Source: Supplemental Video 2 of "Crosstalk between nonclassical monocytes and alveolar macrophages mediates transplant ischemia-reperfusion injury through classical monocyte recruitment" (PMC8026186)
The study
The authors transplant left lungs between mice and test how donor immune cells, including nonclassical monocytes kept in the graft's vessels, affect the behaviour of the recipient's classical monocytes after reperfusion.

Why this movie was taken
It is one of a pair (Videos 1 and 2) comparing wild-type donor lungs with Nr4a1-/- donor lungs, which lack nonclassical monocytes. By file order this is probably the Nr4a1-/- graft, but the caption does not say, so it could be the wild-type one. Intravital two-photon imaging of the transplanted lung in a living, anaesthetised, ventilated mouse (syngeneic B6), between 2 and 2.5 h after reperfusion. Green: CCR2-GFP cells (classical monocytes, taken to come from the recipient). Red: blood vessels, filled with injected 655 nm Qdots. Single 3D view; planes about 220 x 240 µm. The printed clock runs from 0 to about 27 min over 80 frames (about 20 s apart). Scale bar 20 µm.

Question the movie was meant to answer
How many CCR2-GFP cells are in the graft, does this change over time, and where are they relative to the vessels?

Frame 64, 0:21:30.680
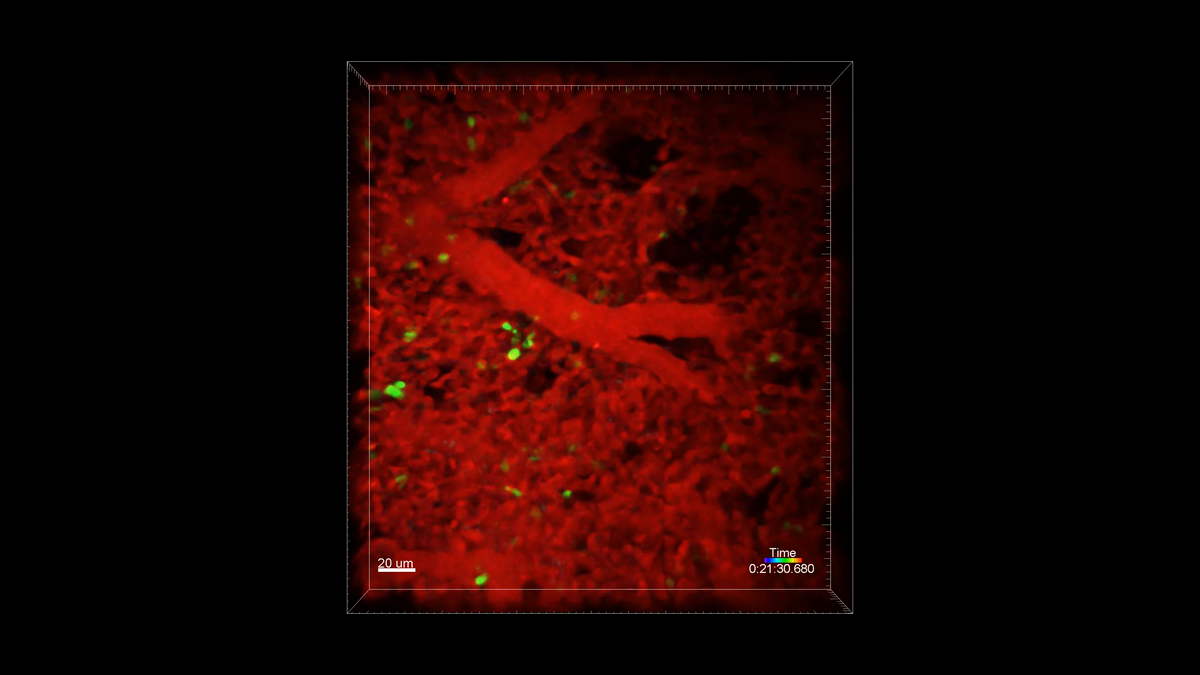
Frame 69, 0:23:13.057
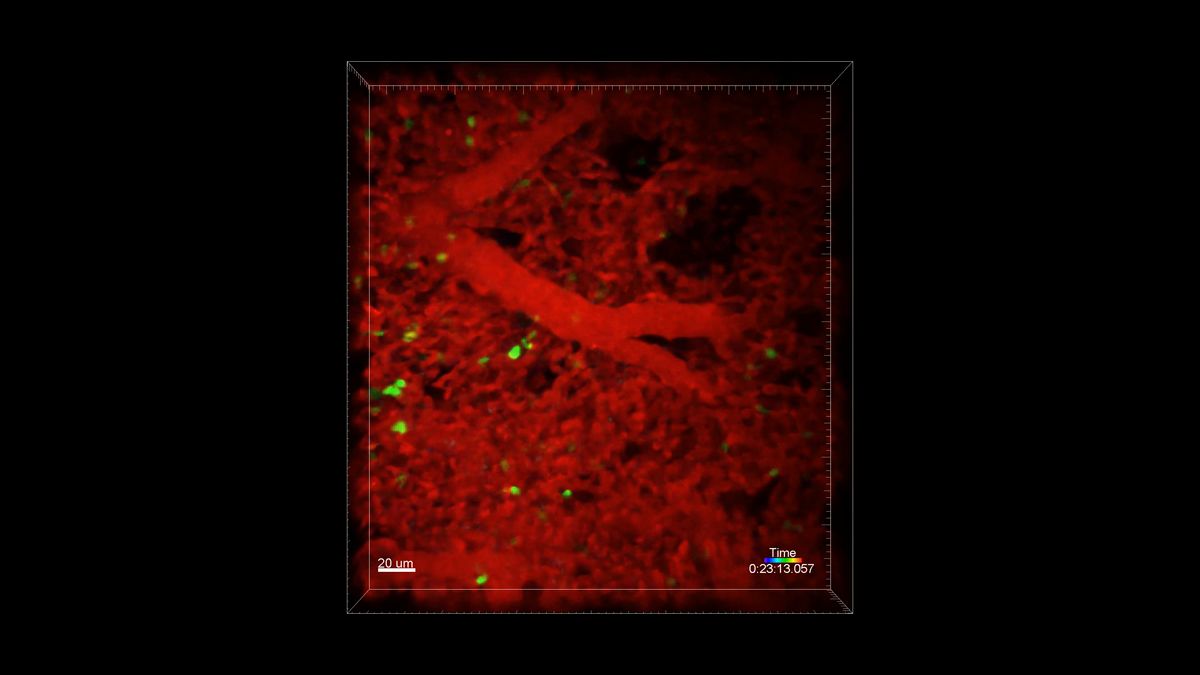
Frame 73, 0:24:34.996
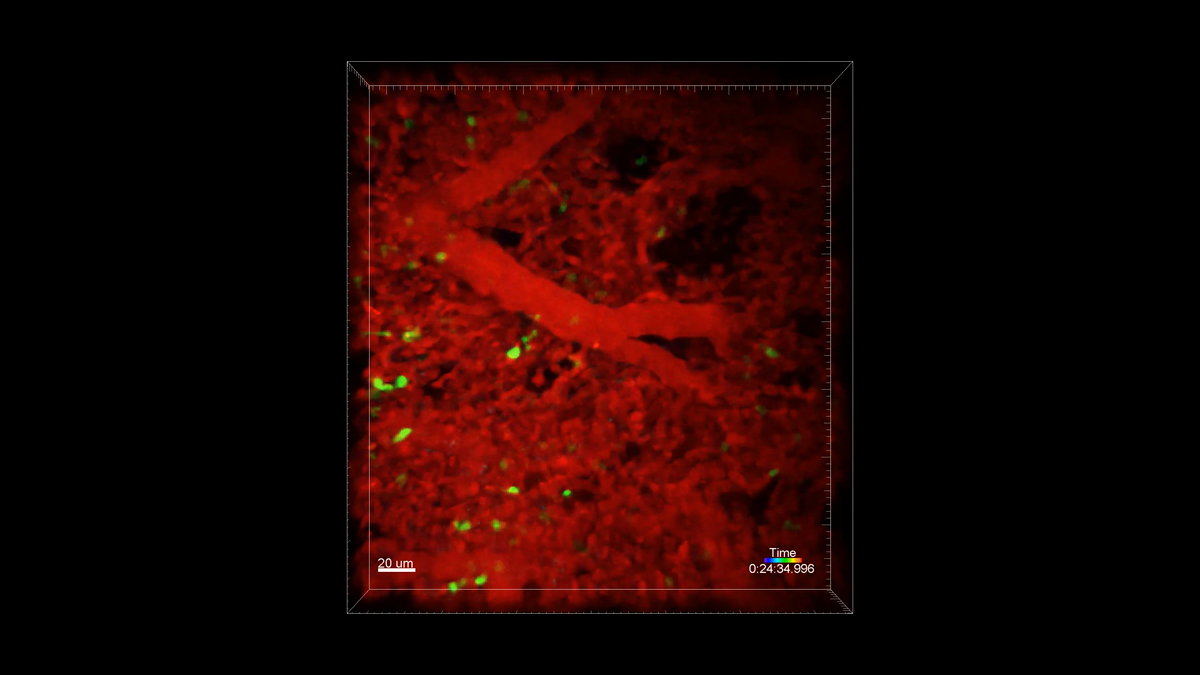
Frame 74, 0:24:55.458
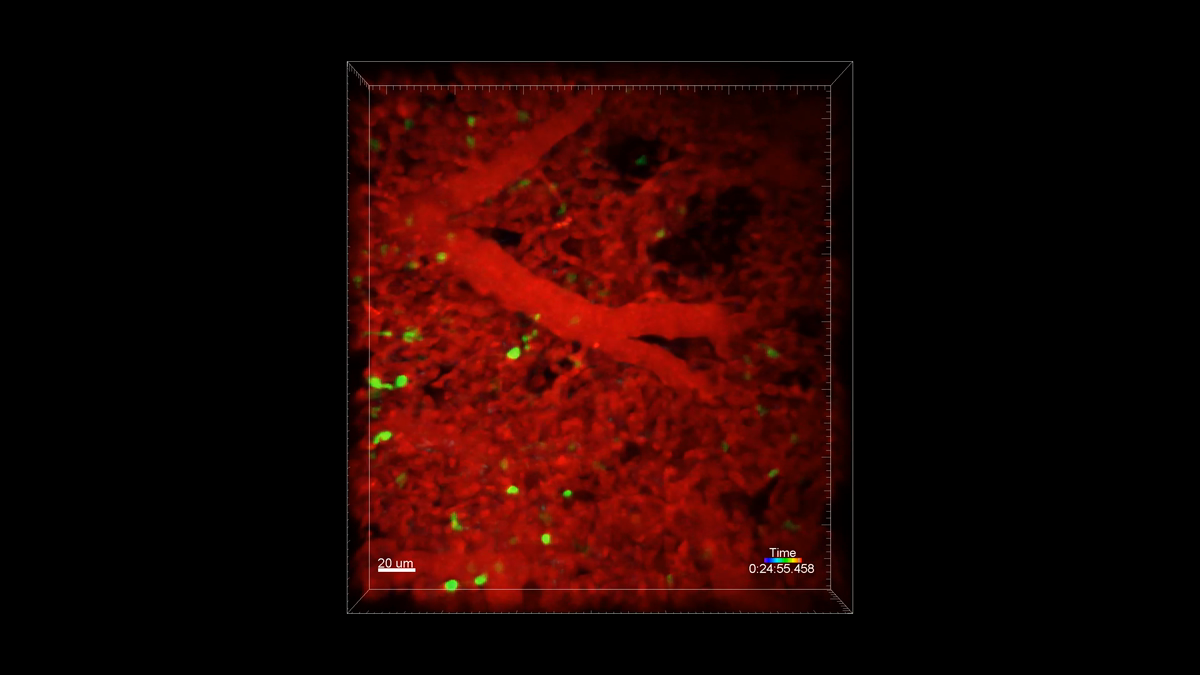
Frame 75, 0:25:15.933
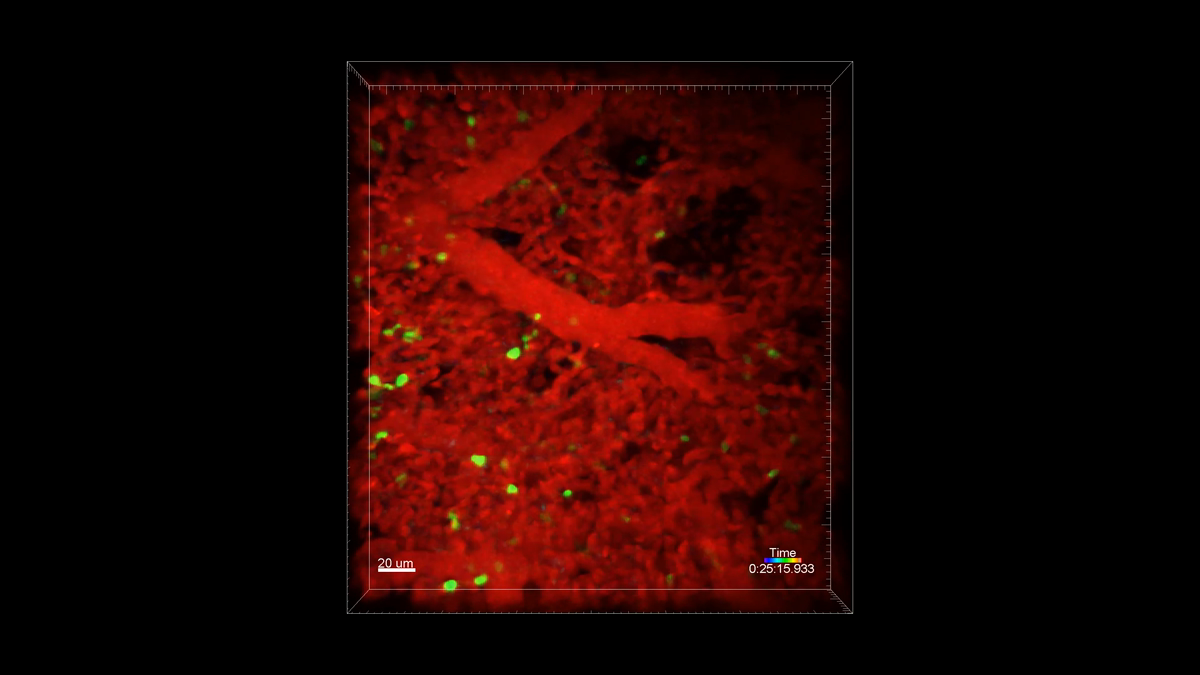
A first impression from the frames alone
A GFP body grows at the vessel margin while a hollow-centred monocyte beside it thins into a beaded strand pointing at it. Seen: the hollow-centred CCR2-GFP cell, held at this site since about frame 21, loses its compact form and becomes a beaded strand. Over the same minutes a faint spot at the vessel margin brightens, enlarges and moves about 2 µm onto the vessel. Inference: these may be two parts of one cell squeezing through a gap, with its mass flowing from tissue into the wall or lumen (reverse transmigration or intravasation), or two cells sharing a path. Growth over more than six minutes at one place is unlike delivery by flow. A single projection cannot exclude a cell creeping round the vessel from its deep side.

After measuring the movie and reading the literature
Two neighbouring cells, not one entering a vessel
A green immune cell that seems to drain through a blood-vessel wall into a growing blob is, in this single event, more likely two cells: the blob can be followed back as a faint object that crept along the vessel edge before the neighbour thinned into a strand.

What cannot be tested comes first: this is a single rendered view, so depth, and whether the body lies in the lumen, in the wall or outside the vessel, stay unknown. The claim concerns one event in one movie.

In a mouse lung graft about two hours after reperfusion, a CCR2-GFP cell beside a large vessel thins into a beaded strand while a green body grows at the vessel edge. The first reader asked whether these are two parts of one cell squeezing back into the vessel.

Both changes are real. The strand lengthens from 10.7 to 13.7 µm between frames 61 and 80, and the body widens from 2.4 to 4.7 µm while moving about 2.7 µm onto the vessel. Some brightening is global, since vessel signal and a near-static cell also brighten, but the body rises about eightfold against about twofold for that cell. The movie does not drift.

Earlier frames argue against one cell. Tracked backwards, the body leads in 6 of 6 search settings to a faint object about 10 µm to its left, present from frame 37. Signal passes in order from there, through a bent shape in frames 54-57, to the body's site by frame 61. The neighbouring cell was separate and bright throughout. In 19 of 19 frames (61-79) the best path from strand to body is 10-19 grey levels, near background, while seven visible links measured the same way are 65-115.

Several measurements go the other way. The path is slightly above its nulls in frames 61-68, and at frame 80 it reaches 25 against 9-11 as the gap narrows to about 3 µm, so late contact is possible. Strand and body levels run in opposite directions (r = -0.83), although frame-to-frame changes agree weakly (r = -0.31), and normalised to static cells the sum is roughly conserved. Clipping makes that balance unreliable either way. Forward tracking is permissive, 23 of 77 arbitrary starts reaching the body, and the precursor is faint.

The best account is a dim cell creeping along the vessel border and then rounding up or coming into clearer view (which of these is untested), beside a neighbour that lengthens after a third cell lands against it.

The tracker found no like event in Video 1, which lacks a comparable vessel; Videos 3 and 4 were not searched. The source paper shows this field as its Nr4a1-/- still, with body and strand visible but unremarked, and plots only density and percent extravasated. Neutrophils returning into brain vessels have been imaged with the crossing tracked; no crossing is shown here. This is probably ordinary monocyte movement that projection made look like one event.

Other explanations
1. One cell crossing into the vessel, mass flowing from strand to body: about 6-7%. For: opposite intensity trends; alignment; strand+body over control cell 2 is about 1.06 early and 1.16 late, over control 3 about 2.8 and 2.4 (arithmetic); the slight excess of the connecting path over nulls, clearest at frame 80. Against: the body's separate earlier track, no path comparable with real links in 19 of 19 frames; clipping near 240 makes mass balance unreliable. 
2. Two cells on one path, the strand cell following towards the vessel: about 20%, inside the 85%. For: the strand straightens and advances at frame 80. Against: one frame only, and the body came from the left, not along the strand. 
3. Gain, focus or display change alone makes the body grow: about 5%. For: vessel and a static cell brighten. Against: the body's rise far exceeds theirs, and it moves. 
4. Flow-delivered cell arresting on the wall: about 3%. Against: gradual arrival; a cell on the same vessel that brightens and shifts between frames 28 and 29 and is gone by 39 shows an abrupt change.

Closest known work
Nearest opened: PMC7753044 (opened by keyword), neutrophils in inflamed mouse brain followed from tissue back into vessels by two-photon imaging. Same: method type, GFP leukocyte, dyed vessel, and the claim suggested here. Differs: neutrophil, brain, with the crossing itself tracked; here the tracked body does not come from the tissue cell. 
PMC10940088 (opened by keyword): two-photon B cell imaging in transplanted mouse lung and classical monocyte extravasation by flow cytometry; no reverse passage in the passages read. 
PMC5742122, PMC8485030 (search openings only): slow crawling of patrolling nonclassical monocytes on endothelium; the nearest ordinary behaviour, but a different subset. 
PMC4956249 (search opening only): reverse transendothelial migration of monocyte-derived cells when JAM-C is interfered with. 
Left as new: nothing established beyond one ordinary instance of a CCR2-GFP cell creeping at a vessel margin in a graft.

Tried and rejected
Mass balance: not discriminating; clipped signal, late gain rise and a brightening static cell. 
Red dip at the body as a lumen or depth test: ambiguous. 
First recurrence detector: missed the known event; discarded for one that recovers it. 
Left-tail measurement of the body: noise-level. 
Forward tracking from arbitrary starts: permissive (23 of 77 reach the body), so identity rests on backward tracking and the ordered hand-off of signal. 
Duplicate frames: none found. Drift: none measured in this movie (median and maximum shift 0 px).

